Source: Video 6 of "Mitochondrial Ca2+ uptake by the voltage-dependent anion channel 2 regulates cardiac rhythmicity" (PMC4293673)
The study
The authors use zebrafish tremblor (tre) mutants, which lack a working heart-specific sodium-calcium exchanger (NCX1h) and so have a calcium extrusion defect. They screen chemicals for effects on the mutant heartbeat and study how heart muscle cells handle calcium.

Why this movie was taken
It is the untreated-mutant member of a set of three calcium maps (wild type, tremblor, and tremblor treated with a compound from the screen). It shows the heart of a living tremblor embryo, called 1 day old in the caption and 36 hours post fertilisation in the methods. Heart muscle expresses the calcium sensor gCaMP4.1 (myl7:gCaMP4.1). Contraction was blocked with a tnnt2 morpholino, so the heart should not beat. Fluorescence of each pixel was normalised and shown as a heat map. Single panel: the heart-shaped area is white with coloured pixels, the outside black. No colour key, clock, scale bar or chamber labels are visible. Acquisition was 30 ms per frame; whether the file keeps every frame is not stated.

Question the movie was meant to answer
Where and when do calcium signals appear in the mutant heart, and how are they organised in space and time?

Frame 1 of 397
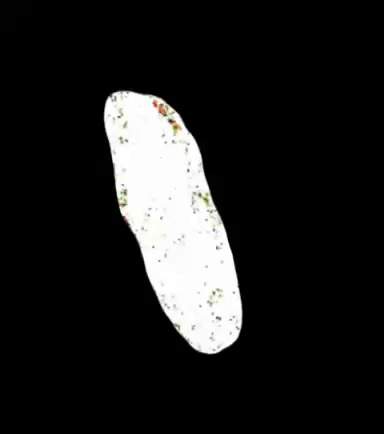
The heart of this tremblor embryo is still a simple tube of electrically coupled muscle cells, running from atrium to ventricle, though the movie does not label which end is which. In a normal heart at this stage, pacemaker cells at the inflow trigger an action potential that passes from cell to cell, and L-type calcium entry supports both that action potential and the calcium transient (PMC4161048). How much the sarcoplasmic reticulum adds is debated in fish (PMC3163583). Each cell then clears calcium by pumping it back into the store and by exporting it through NCX1h. Tremblor cells lack working NCX1h and are known to become overloaded with calcium (PMC8416314). The tnnt2 morpholino removes a troponin needed for contraction, leaving excitation and calcium cycling to be read by gCaMP4.1 without movement.

At this moment the heart muscle is mostly near baseline, with calcium signal confined to separate small groups of cells. The strongest group lies along one wall near one end, with weaker patches along both walls and toward the opposite end. No continuous front spans the tube, which could mean local, uncoordinated calcium release or entry, although one frame cannot exclude the tail of a wave. Resting wild-type muscle in this set also shows small flickering patches along its walls between beats, so noise amplified by normalisation may account for some patches as well as for the isolated specks.

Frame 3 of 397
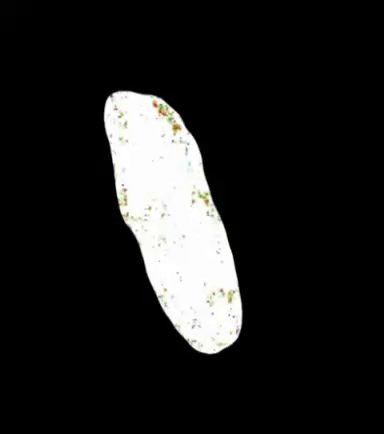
The calcium-active groups of muscle cells stay where they were, each on its own stretch of wall, and their activity does not spread into the quiet muscle between them. The strongest group, along the wall near one end, keeps its position and extent, and the paired patches at mid-tube also persist. The map is renewed only at about every third frame of the file, so this is just one step on, about 30 ms if each new map is one acquisition. Local calcium transients in the wild-type heart of this set last about six such maps, so persistence alone does not show failed extrusion. A wild-type wave crosses the whole heart in six or seven maps, however, so a travelling front should have shifted visibly, and none moves here, which weakens the wave-tail alternative.

Small signals appear beside the wall near the opposite end and in a thin row reaching inward at the narrowing of the tube. They arise apart from the strongest group, so they are probably local calcium release or entry rather than spread from it, although noise could also switch on within one map.

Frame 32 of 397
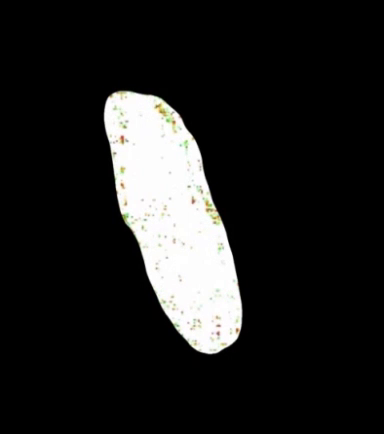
The heart muscle shows local calcium events that rise and fall out of step, with no shared beat. The group on the curved wall near one end dims, then recovers at the same site. The mid-tube group on that wall strengthens while the group near the opposite end fades, and small sites along the facing wall switch on at different times. Patches appear between the first two groups, but in no consistent order, so only short-range spread remains possible.

This spans about ten maps, roughly 0.3 s if each is one 30 ms acquisition. A wild-type wave would cross the tube in that time, but wild-type beats in this set are 31–38 maps apart, so a rest between beats could still look like this. Without NCX1h, retained calcium could overload the stores, which then leak or release spontaneously; altered membrane excitability or a silent pacemaker could also leave the tube without a wave. The signal's concentration along the walls may partly reflect muscle seen edge-on, and dim wall tissue is where noise would flicker most.

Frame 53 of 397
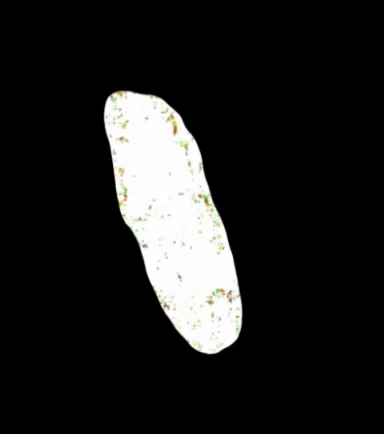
Local groups of muscle cells keep flickering on their own schedules, and the site near the opposite end, which had faded, becomes active again. It switches on early in this interval as a compact patch, then appears as an arc that reaches the adjacent wall, an expansion that could be spread between coupled neighbours or separate cells firing.

The curved-wall group dims, recovers and fades again, and only its part nearest mid-tube is active now. The mid-tube group shrinks and then re-expands while the curved-wall group is fading. A small site between them peaks in the gap, so a signal may have crept along this wall, but the facing wall does not follow and the opposite end was already active.

Sites re-activate within two or three maps, under 0.1 s if each is one 30 ms acquisition. That is shorter than a local wild-type calcium transient in this set, about six maps, so it does not show whole cells emptying and refilling their cytosol without NCX1h. Brief, spark-like store release is fast enough (half-decay about 27 ms in trout heart cells, with similar sparks in zebrafish; PMC3163583), and so are different cells taking turns or noise.

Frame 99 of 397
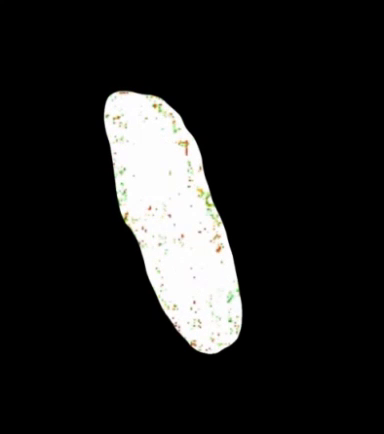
The heart muscle's local calcium activity hints at order along the curved wall, but only loosely. The strongest signal lies near the tube's end around frame 70, nearer mid-tube by frames 76–82, and at the small site between the two groups by frames 91–100. The small site flickers once before the middle step, however, and the part near the tube's end brightens again during the last, so no clean front moves. The sequence takes about ten maps, roughly 0.3 s if each is one 30 ms acquisition, for less than a fifth of the tube, whereas a wild-type wave crosses the whole heart in six or seven maps. Calcium-induced release creeping between overloaded neighbours could be that slow, but so could cells firing in sequence by chance. It does not pace the tube: the mid-tube group falls nearly silent, then re-ignites before that signal reaches it, and later activity appears farther along its wall.

The facing wall quietens and partly recovers at about the same time as mid-tube, while the curved wall stays active. The site near the opposite end does not share the start of this lull: its wall end stays bright while mid-tube is silent and fades afterwards, and its inner part then re-ignites. The lull therefore says little about coupling along the tube.

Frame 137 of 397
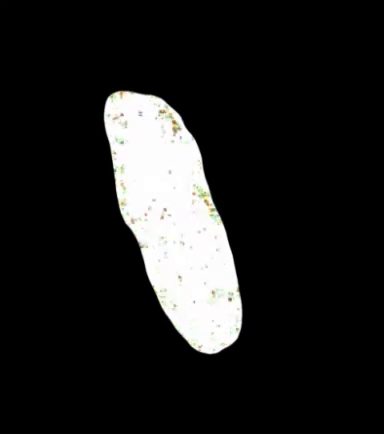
The curved-wall cells become active again, and this time the small site beside them flares with them instead of after them. That site is already active and stays so for about 13 frames, then weakens as the curved-wall group rebuilds. Around frames 125–127 both peak together; the group then declines to a core of still-active cells while the small site goes nearly silent. The loose stepwise order I described earlier is not repeated, so a shared input to neighbours, or independent firing, now looks likelier than a regular slow wave along this wall.

The mid-tube group and the site near the opposite end dim at overlapping times and are both active again by frame 118, about 0.1 s of lull if each new map is one 30 ms acquisition. They then part: mid-tube peaks later, strongly, while the other fades. Any coupling between them is therefore probably weak or absent. Repeated recovery would fit brief release and reuptake by stores, although this map cannot distinguish store release from membrane-triggered entry, or either from noise in a dim patch.

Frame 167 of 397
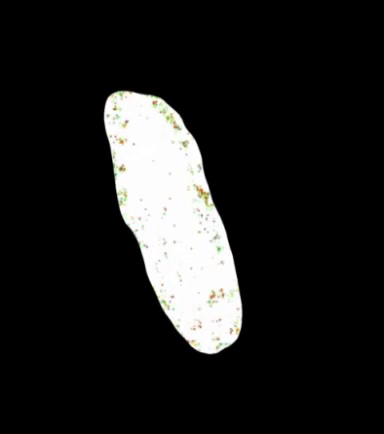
The curved-wall cells now stay active for the whole interval, about ten maps or 0.3 s if each is one 30 ms acquisition. Their signal first extends from the remaining core toward the tube's end, then weakens without going silent. This outlasts a local transient in the wild-type heart of this set, about six maps, so it could reflect slow calcium removal without NCX1h, but overlapping releases from several cells in the patch would look the same. The small site between this group and mid-tube switches back on early and fluctuates beside it, so these neighbours can be active together as well as at different times, which argues against a fixed firing order.

The mid-tube group fades midway and then re-ignites in place, while the arc near the opposite end is already active again. This mismatch gives no support to shared timing between those two sites. A small site farther along the mid-tube wall also persists, and patches strengthen at the opposite tip and on the facing wall. More of the muscle is therefore active, but still as separate sources, probably spontaneous store release or local membrane-triggered entry, with no wave crossing the tube.

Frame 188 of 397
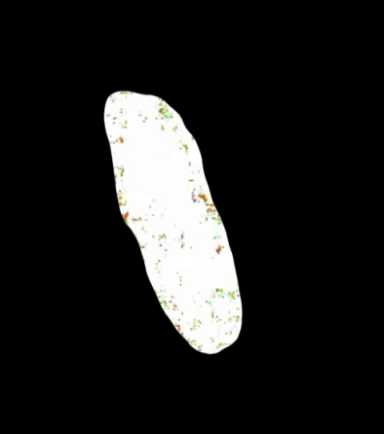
The facing wall now carries much of the heart's calcium activity, and its cells fire out of step with mid-tube. Sites toward the tube's end on that wall strengthen while mid-tube is also active, but they stay active, as does the patch nearer the narrowing, when mid-tube falls almost silent. The arc near the opposite end dims while mid-tube is strong and has returned by that lull, which again argues against shared timing between them.

As the patch above the narrowing weakens, a compact site switches on just beyond it and persists. This could be calcium-induced release or current passing between coupled neighbours, or independent firing.

Mid-tube re-ignites twice, about 0.1 s apart if each new map is one 30 ms acquisition, and ends spread farther along its wall. That is too quick to be two complete cell-wide transients of wild-type length, so it more probably reflects different cells taking turns, brief store release or noise, and says little about how fast calcium is cleared. Around frame 178, activity lines much of the curved wall down to mid-tube within a single map, without a moving front, and is gone in the next.

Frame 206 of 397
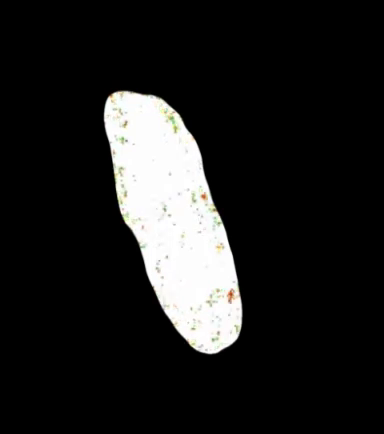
Neighbouring patches within the same active group now separate in time, suggesting that each group contains several calcium sources. At mid-tube, the part nearer the opposite end is strong first, while the adjoining part dips, recovers and holds, then dims and re-ignites. That last cycle takes about three maps, or 0.1 s if each is one 30 ms acquisition. The earlier part meanwhile weakens, and the site farther along this wall peaks and then weakens too. Cells taking turns, or brief spark-like release, can therefore explain much of the group's quick recovery without a full cycle of calcium clearance in any one cell.

Near the opposite end, the whole arc strengthens, then activity narrows to its wall end, which becomes strongest as the rest dims. Calcium-induced release between neighbours could do this, but so could independent firing. The curved-wall group rebuilds and briefly peaks while mid-tube is weak, and facing-wall cells near the narrowing quieten while those at the tube's end flare. No wave links these sites, which still fits spontaneous store release or local membrane-triggered entry.

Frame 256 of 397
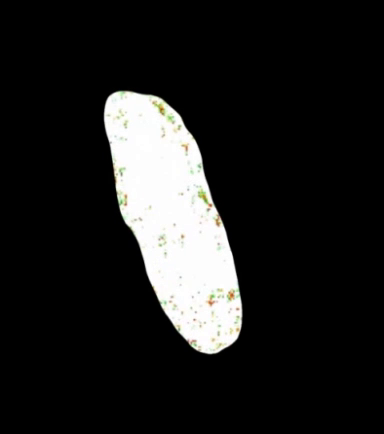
Two neighbouring sources on the mid-tube wall take turns before briefly becoming active together. The compact site farther along is strong when mid-tube is reduced, weak as mid-tube expands, then strong again as mid-tube dims. It weakens once mid-tube broadens, yet later activity lines much of the wall between them. Mutual refractoriness or store depletion could produce this alternation, but so could independent oscillators drifting in and out of step. The site peaks near frames 214, 232 and 250, about 0.2 s apart if each new map is one 30 ms acquisition, faster than the roughly one beat per second of the wild-type heart in this set.

The curved-wall group peaks and extends to the small site, then fades near the tube's end before rebuilding there. The arc near the opposite end also becomes quiet and returns as two patches. Around frames 229–240 the whole tube passes through one of its quietest spells, and many sites brighten together by about frame 250. This overlap leaves weak coupling possible, although a shift in normalisation or compression would act on all sites at once too. A cluster away from either wall, beyond the narrowing, appears and persists, so edge-on viewing does not explain every active site. Still no wave crosses the tube.

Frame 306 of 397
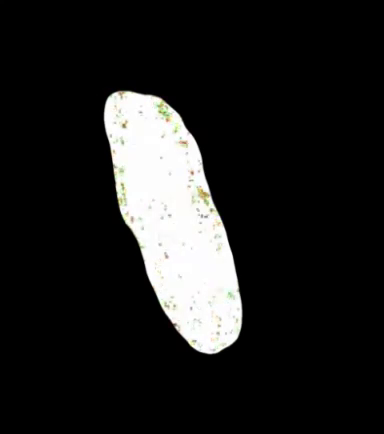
The curved-wall cells and the small site beside them become active in order once, after most of that wall falls quiet near frame 271. The group recovers first at its part nearest mid-tube while the small site is still weak, and two maps later, about 60 ms if each is one 30 ms acquisition, that site flares. It weakens and flares again with a thin row of active spots toward mid-tube, and the mid-tube group then strengthens as the small site shrinks. Calcium-induced release or slow current spread could link these neighbours. Over the movie so far, though, neither has reliably led the other, and mid-tube was never fully silent, so independent cycling remains just as possible.

The source farther along the mid-tube wall fades and has not recovered by the time mid-tube is strong. Facing-wall cells fire first toward the tube's end, then near the narrowing. The arc dims, returns as two patches, shifts to its inner patch and nearly goes silent. Any conduction thus probably stays local, and local signals still fall without NCX1h.

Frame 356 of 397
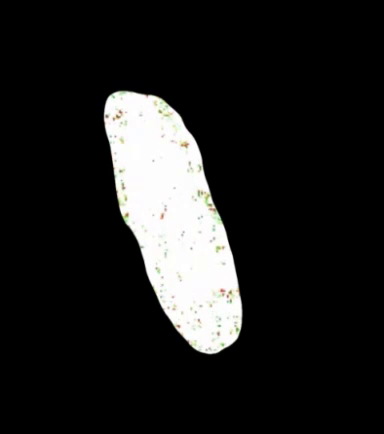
The curved-wall cells and the small site beside them are mostly active together, with only a faint repeat of their earlier order. Near frame 319 the small site makes its strongest flare so far, while the part of the group nearest mid-tube is active too. Later that part stays strong while the small site dwindles, and two or three maps afterwards, under 0.1 s if each is one 30 ms acquisition, the group fades as the site returns to a modest level. Calcium-induced release or current passing between neighbours could produce this, but so could independent flicker, and it adds little to the case for spread. A row of spots reaches toward mid-tube around frames 319–337, without a front moving along it.

Facing-wall cells stay strong for much of this time, including as mid-tube dims, then quieten as it recovers, so the walls still lack a common pacemaker. The source farther along the mid-tube wall returns after about 30 maps, or 0.9 s, of weak activity, much longer than its earlier cycle of about 0.2 s. That irregularity suits spontaneous release from variably loaded stores better than a fixed-period oscillator, although intermittent local excitation or noise remains possible. Local signals still fall without NCX1h, but no tube-wide wave appears.

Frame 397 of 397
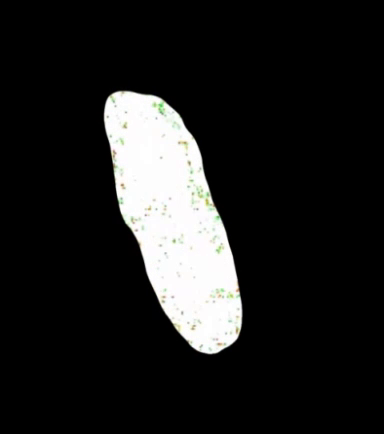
The curved-wall cells brighten twice more, near frames 370–376 and 394, about 0.2 s apart if each new map is one 30 ms acquisition, without producing a beat. In the first, the group and the small site beside it peak together, and the site grows a short limb along the wall. The mid-tube part nearer the opposite end flares to its strongest level in the movie at the same time, near frame 373, while the stretch of wall between them stays quiet. Nothing is seen travelling from one to the other. Before the second brightening, a broken row of active spots already bridges the small site and mid-tube, by frame 388, and it remains as the group fades. That order is the reverse of spread from the curved wall, so shared timing here could be chance, current through tissue that shows no signal, or a change affecting the whole map.

The arc near the opposite end is weak at the first curved-wall peak and recovers as that peak declines, while the facing wall flickers on its own schedule. To the last frame, then, calcium signals rise and fall locally with no tube-wide wave. The whole movie has 133 maps, and a wild-type heart in this set makes four complete waves in about that number. Missing waves are therefore a real loss of coordinated excitation in this heart and not a pause between beats. Calcium overload probably underlies it, although a pacemaker silenced by loss of NCX1h could also contribute.

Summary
In a normal embryonic heart, a pacemaker-triggered action potential crosses coupled muscle cells, and each cell admits and releases calcium, then clears it. This tremblor heart lacks working NCX1h, and its movement is blocked. The file's 397 frames hold 133 successive maps, about 4 s if each is one 30 ms acquisition. Throughout, gCaMP4.1 signal came from separate small patches, mostly along the walls, and never from more than a few percent of the tube. The patches already stood apart at frame 1, and by frames 32–53 they were rising and falling out of step. Most brightenings lasted one to three maps (30–90 ms), though the curved wall stayed active for about 0.3 s (to frame 167), and one site went weak for about 0.9 s (before frame 356). Neighbours often brightened together, but no consistent direction of spread emerged, and no wave crossed the tube. Over a similar number of maps, the wild-type heart of this set makes four waves, about 1 s apart, each crossing end to end in six or seven maps. Tremblor treated with the screen compound makes waves again, about 1.4 s apart, so muscle lacking NCX1h can conduct and clear calcium.

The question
Calcium signals appear as small patches at recurring sites: the curved wall, mid-tube, the facing wall and an arc near the opposite end. They rise and fall irregularly, without a common beat or tube-wide wave. Frames 1, 53, 167, 256 and 397 show the separate patches. The movie answers the question clearly on coordination: the wave is absent. It answers less clearly where calcium is released, because wild-type walls flicker in fixed small patches between beats too, at similar average strength, and only the hottest mutant sites look somewhat stronger. Part of the patchwork may therefore be noise amplified by normalisation. There is no colour key or chamber label, and the three maps may not share one scale.

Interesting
1. The wave is missing although the tissue can carry one after treatment. Overloaded stores releasing out of step could disrupt excitation, or the pacemaker may fail to fire. In mouse atrial NCX1 knockouts, pacemaker cells fall silent while calcium sparks recur at fixed places and the atria can still be paced (PMC3836769). Confidence is high for the missing wave, low for the cause. Voltage imaging with optical pacing would separate failed initiation from failed conduction.

2. The same sites re-ignite throughout (frames 1–397), in one to three maps, faster than a local wild-type transient of about six. Brief spark-like release could do this, as fish heart cells have sparks of about that speed (PMC3163583), but dim wall tissue would also flicker at fixed sites. Confidence in the recurrence is high, in its meaning low. Raw light-sheet imaging with a calcium-independent fluorophore, and ryanodine-receptor block, would separate these.

3. The curved-wall group and its neighbour sometimes brighten in order (frames 99, 306), but also together (frames 137, 356) and once in reverse (frame 397). Weak electrical coupling or short-range calcium-induced release may link them, but confidence is low. Faster single-cell imaging with gap-junction block would test it.

